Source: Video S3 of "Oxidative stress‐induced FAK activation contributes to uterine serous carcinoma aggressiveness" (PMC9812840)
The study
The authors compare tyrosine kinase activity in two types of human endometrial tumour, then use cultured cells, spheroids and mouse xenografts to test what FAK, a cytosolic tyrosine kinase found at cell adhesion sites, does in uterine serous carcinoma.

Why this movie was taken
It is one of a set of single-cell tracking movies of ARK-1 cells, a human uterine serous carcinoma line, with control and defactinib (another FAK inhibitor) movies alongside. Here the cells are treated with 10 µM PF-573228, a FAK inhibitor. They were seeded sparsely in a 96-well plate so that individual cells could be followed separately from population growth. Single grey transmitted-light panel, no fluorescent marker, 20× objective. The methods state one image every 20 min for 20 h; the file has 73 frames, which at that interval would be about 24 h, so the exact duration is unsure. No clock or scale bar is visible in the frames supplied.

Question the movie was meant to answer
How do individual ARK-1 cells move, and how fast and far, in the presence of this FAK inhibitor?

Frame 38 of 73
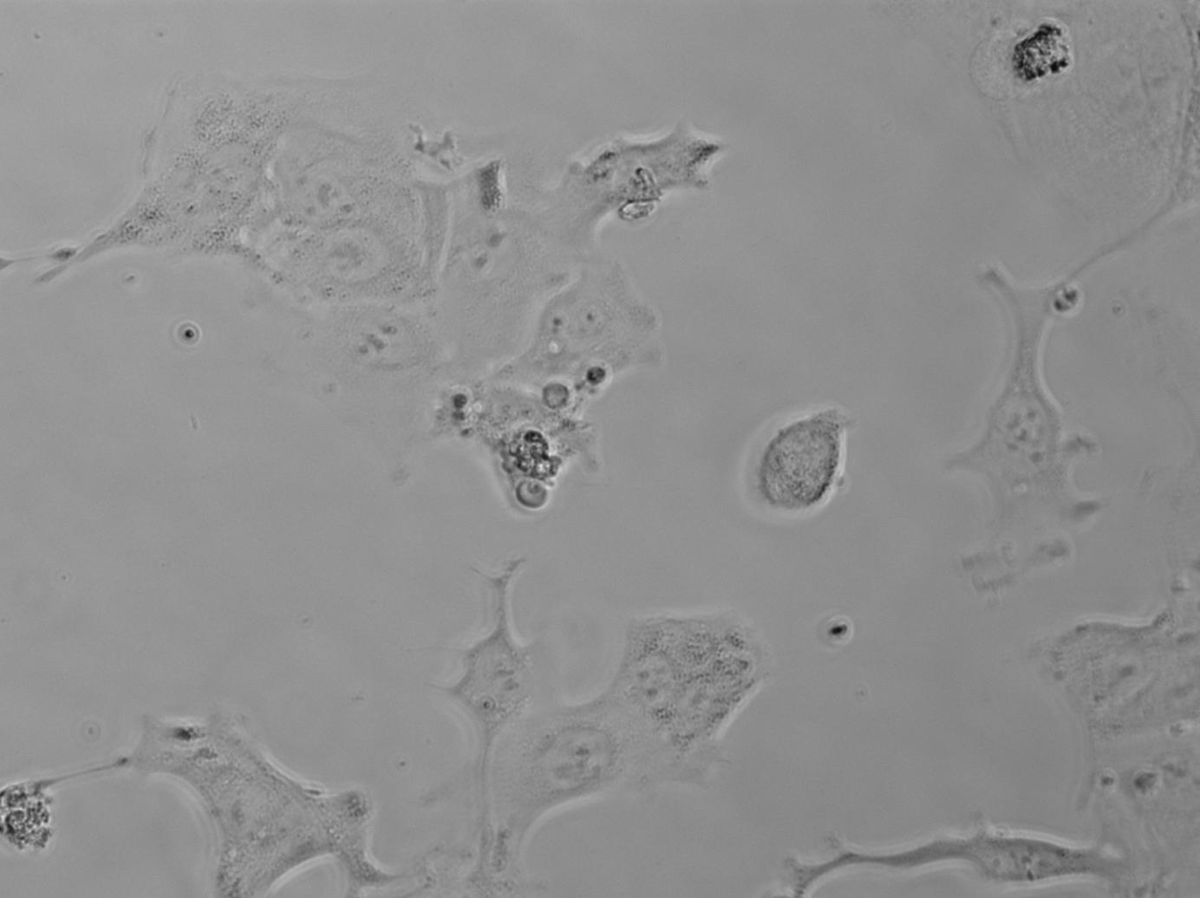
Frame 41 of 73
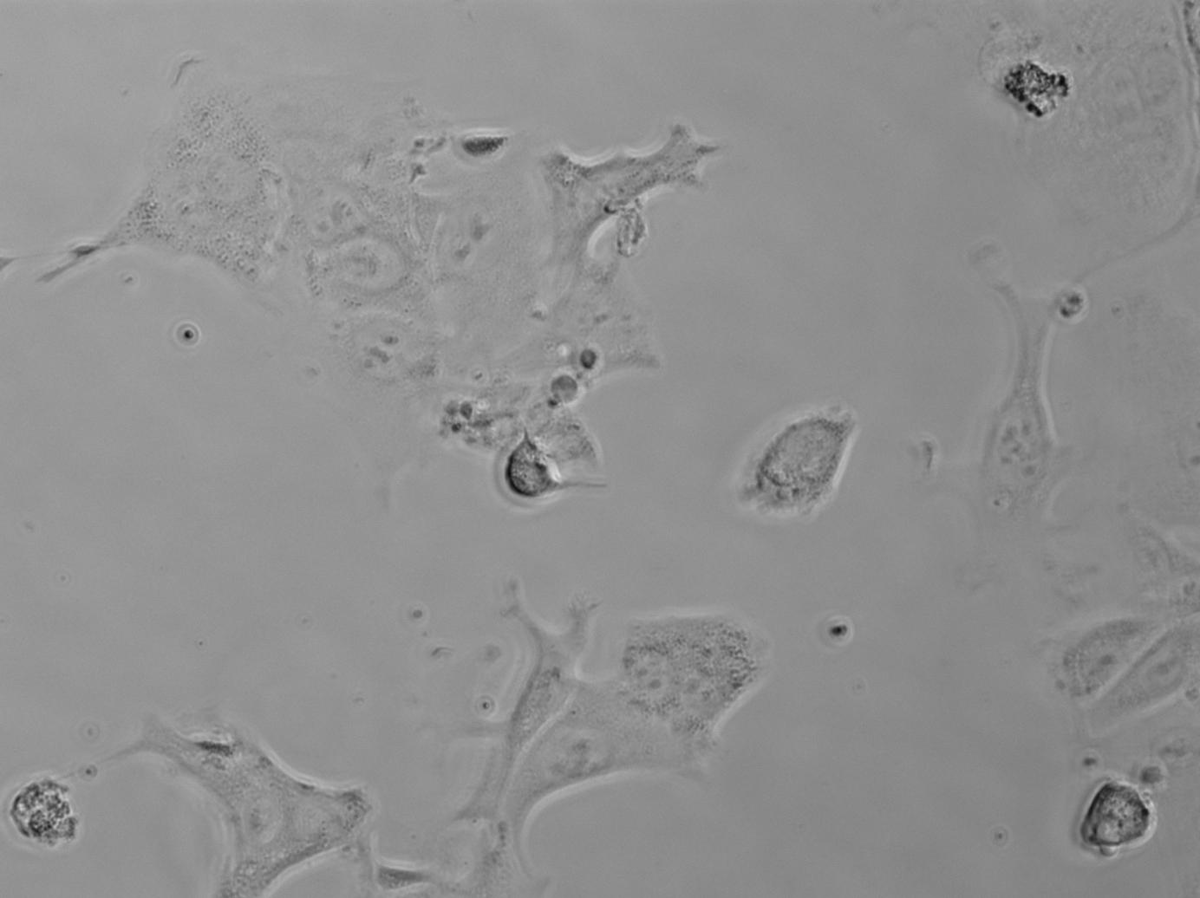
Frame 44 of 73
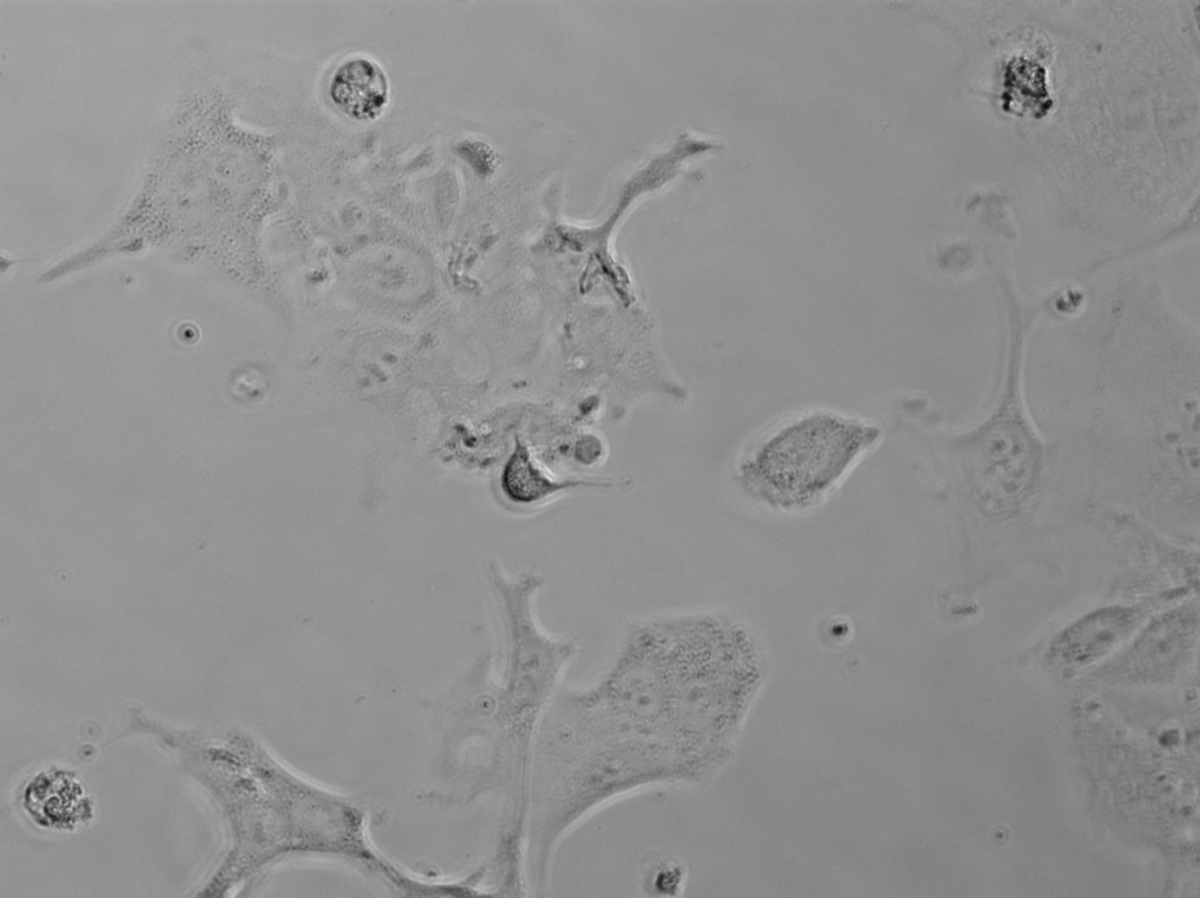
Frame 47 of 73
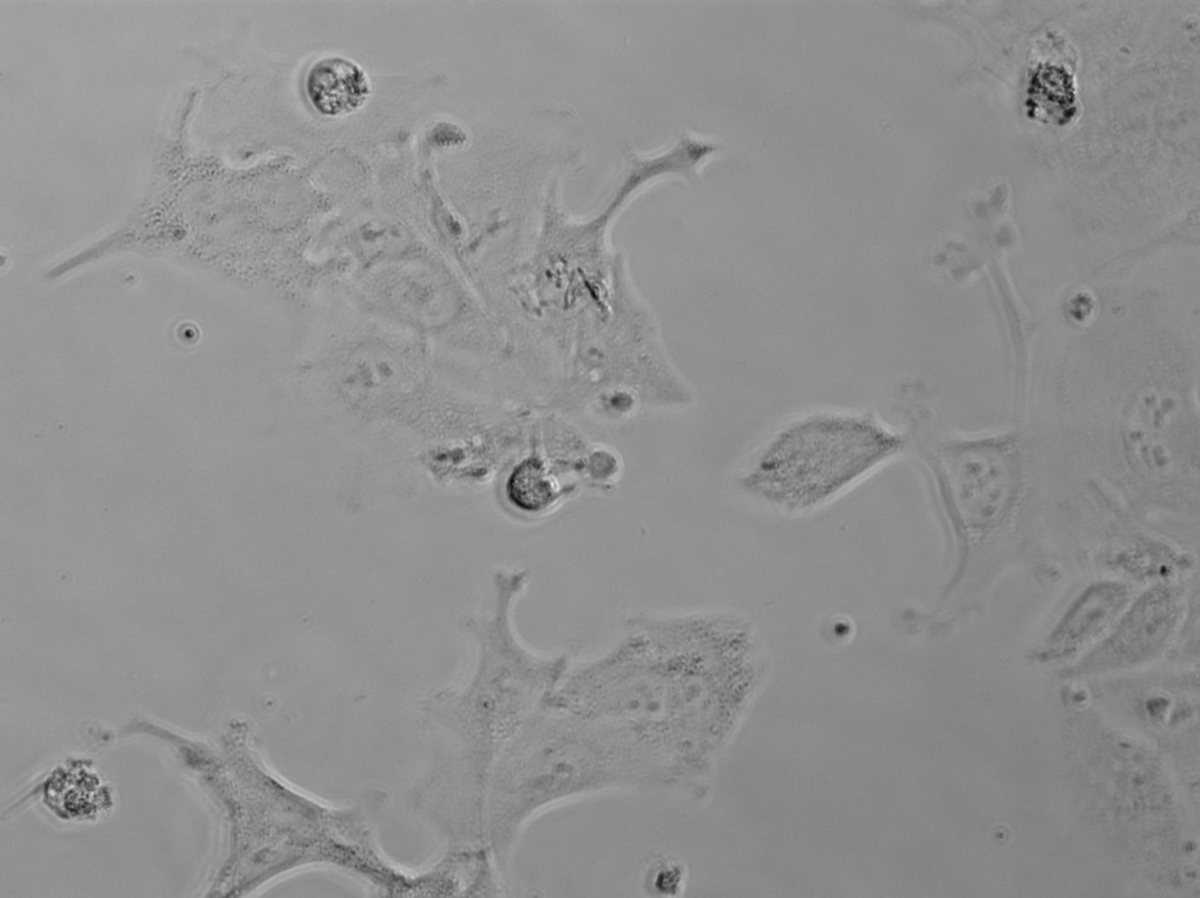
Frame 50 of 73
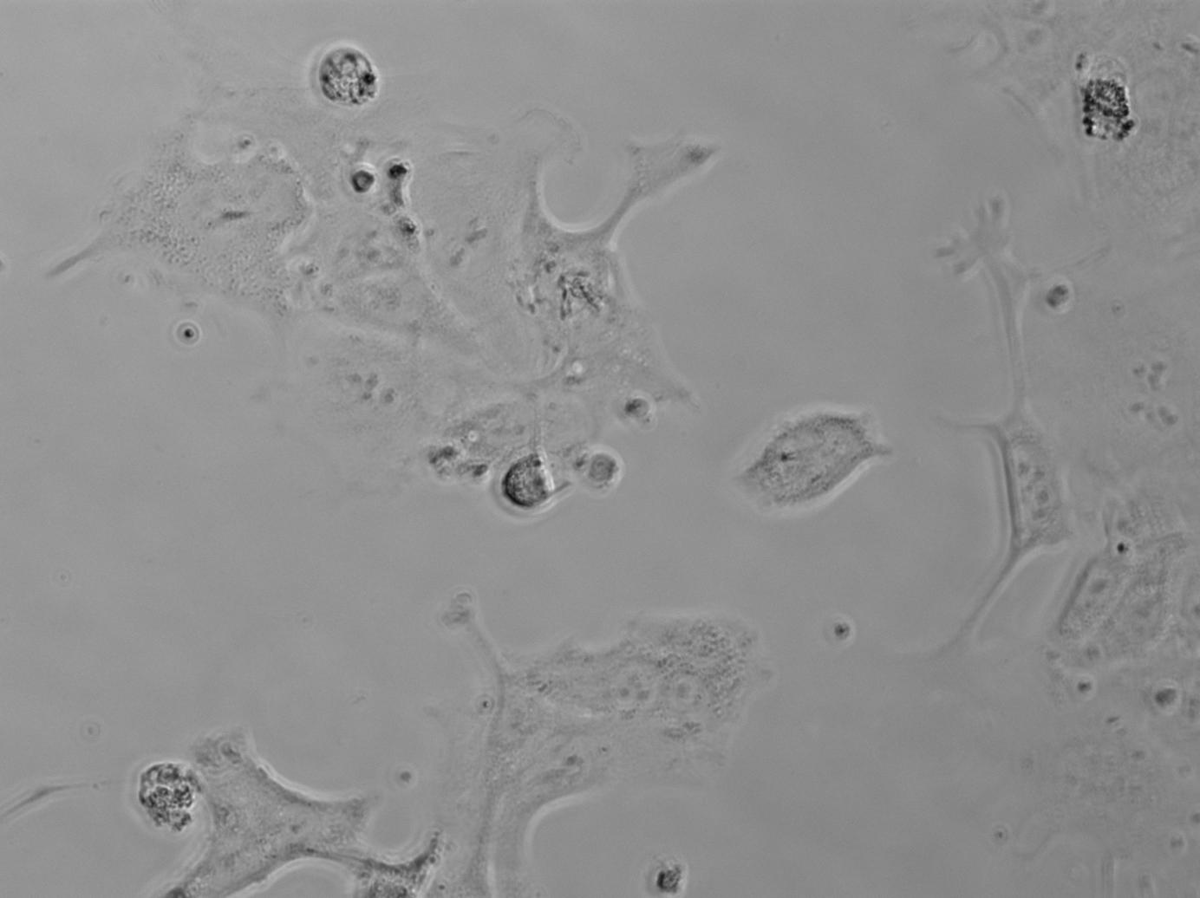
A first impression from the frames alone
A dark, twisted, filament-like structure stays with one cell for about 12 h and marks the site of its final collapse. Seen: when this cell flattens at frame 35, a looped, refractile structure lies on its body. It changes from loops (35–42) to crossed rods (44–50) to a compact tuft (52–70), and moves to the margin next to the deep concave edge. At frame 72 the cell collapses around the same place with a rod-like piece projecting. Before spreading, the same cell repeatedly put out and resorbed a ragged tuft (11–33), so the structure may be its continuation. The notes record the tuft but not this persistent body. Inference: it could be folded surface membrane not used in spreading, a tangle of matrix fibrils gathered by contractile force, or debris carried on the dorsal surface.

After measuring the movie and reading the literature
Cell carries a crumpled shred of debris
The dark looped structure on one drug-treated tumour cell is most likely a crumpled shred of debris that the cell picked up; its landing was not filmed, but cells in two sister movies are seen taking up such shreds from the dish.

What is not shown comes first. The landing of a shred was filmed for 0 of the 2 bodies in this movie, there is no stain or z-stack, and the test of sudden onset came out neutral: both bodies appear between two frames, but 45 such onsets occur in this movie, mostly from cells moving.

The structure itself is real. A double-edged loop lies on the upper-centre cell at frame 35, becomes crossed rods, and then a tuft beside the concave margin. It travels about 175 px while a dot on the dish drifts about 9 px. Template matching suggests a coherent body at 44-51 and 64-70, less so at 35-40, and the baselines overlap.

Three details change its meaning. A ragged tuft was already beside the rounded cell at frame 11, and is probably the same body, though lost to view at 17-19. A second ragged piece is on the neighbouring colony from frame 30, and a tangle that is probably this piece joins the first at 54-56. At 40-43 the body hangs over the cell edge and then lies over neighbouring cytoplasm, so it is unlikely to be inside the cell.

The strongest evidence is in sister movies. In Video S6, without a FAK inhibitor, a flake sits on bare dish for 17 frames, is touched by a cell tip, and at frame 18 is pulled off and folded onto the cell, which carries it as a dark tuft. In the defactinib movie a free wavy strand is gathered onto a shred already held by a cell within about four frames, and a compact dark lump then rides on a spread cell to frame 72. These are one event each in 2 of 5 other movies, picked by eye. In the present movie, a free looped film crosses cell-free space at frame 16.

The best reading for this one body is therefore captured debris, the first reader's third option, at about 78%. What the shred is made of, its place on top of the cell and the force that moves it are untested. A long-lived membrane fold is the main rival. The final rounding at 72-73 is one coincidence at the end of the file; the defactinib carrier remains spread.

The source paper reports only tracking measures; Figs 3 and 5 and the supplement text do not show such bodies. Carriage of surface-bound objects is established (PMC5299216). No treatment effect can be claimed. Interest is low.

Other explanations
1. The cell's own long-lived membrane fold or ruffle: about 13%. For: appears beside the cell in one interval, as living protrusions also do; changes shape at 11-14. Against: lasts about 37 frames from 35, overhangs and lies over a neighbour, and shreds of this look are seen off cells. 2. Matrix fibrils made and gathered by the cell itself: about 7%; untestable without stain. 3. Drug precipitate: about 2%; against: soft loops, and a shred is taken up in a movie without inhibitor. 4. The body causes or marks collapse: not supported; 1 coincidence here, while the S2 carrier is still spread at 72. 5. Drift or repeated frames: rejected.

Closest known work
Nearest opened: PMC5299216 (passages). A bead bound at the lamellipodium edge of a fibroblast is carried toward the nucleus, and its introduction states that small objects bound near the edge are so transported. Same: an attached object is carried inward. Different: small artificial bead; here a large soft shred of unknown make-up, over hours. What is left as new is only this cargo in this cell line, an incidental example. Abstracts only, not opened: PMC2518865 (virus particles along protrusions), PMC5712531 (dead-cell clearance by non-professional phagocytes), PMC2934852 (FAK at ruffles).

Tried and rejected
Sudden appearance as proof of landing: rejected after the null test (onsets 45 main, 291 S1, 74 S2, 65 S4, 231 S6, 72 S5; with stable texture for three frames 7, 23, 10, 6, 19, 8). A check gave a picture but no printed numbers; a check is a faster rerun. Counting one-frame objects to compare treatments: 92-777 hits per movie, mostly moving cells, unusable. Dot location failed in a check (wrong box), repeated in a check. The tracker of a check wanders off the body at 42-44; those values are not used. A dark clump in S5 (39-50) is a granular rounding cell. Searches in checks gave no closer match. In the first version the step count of template matches and the file-to-video label for S1 were misstated; both are corrected here.

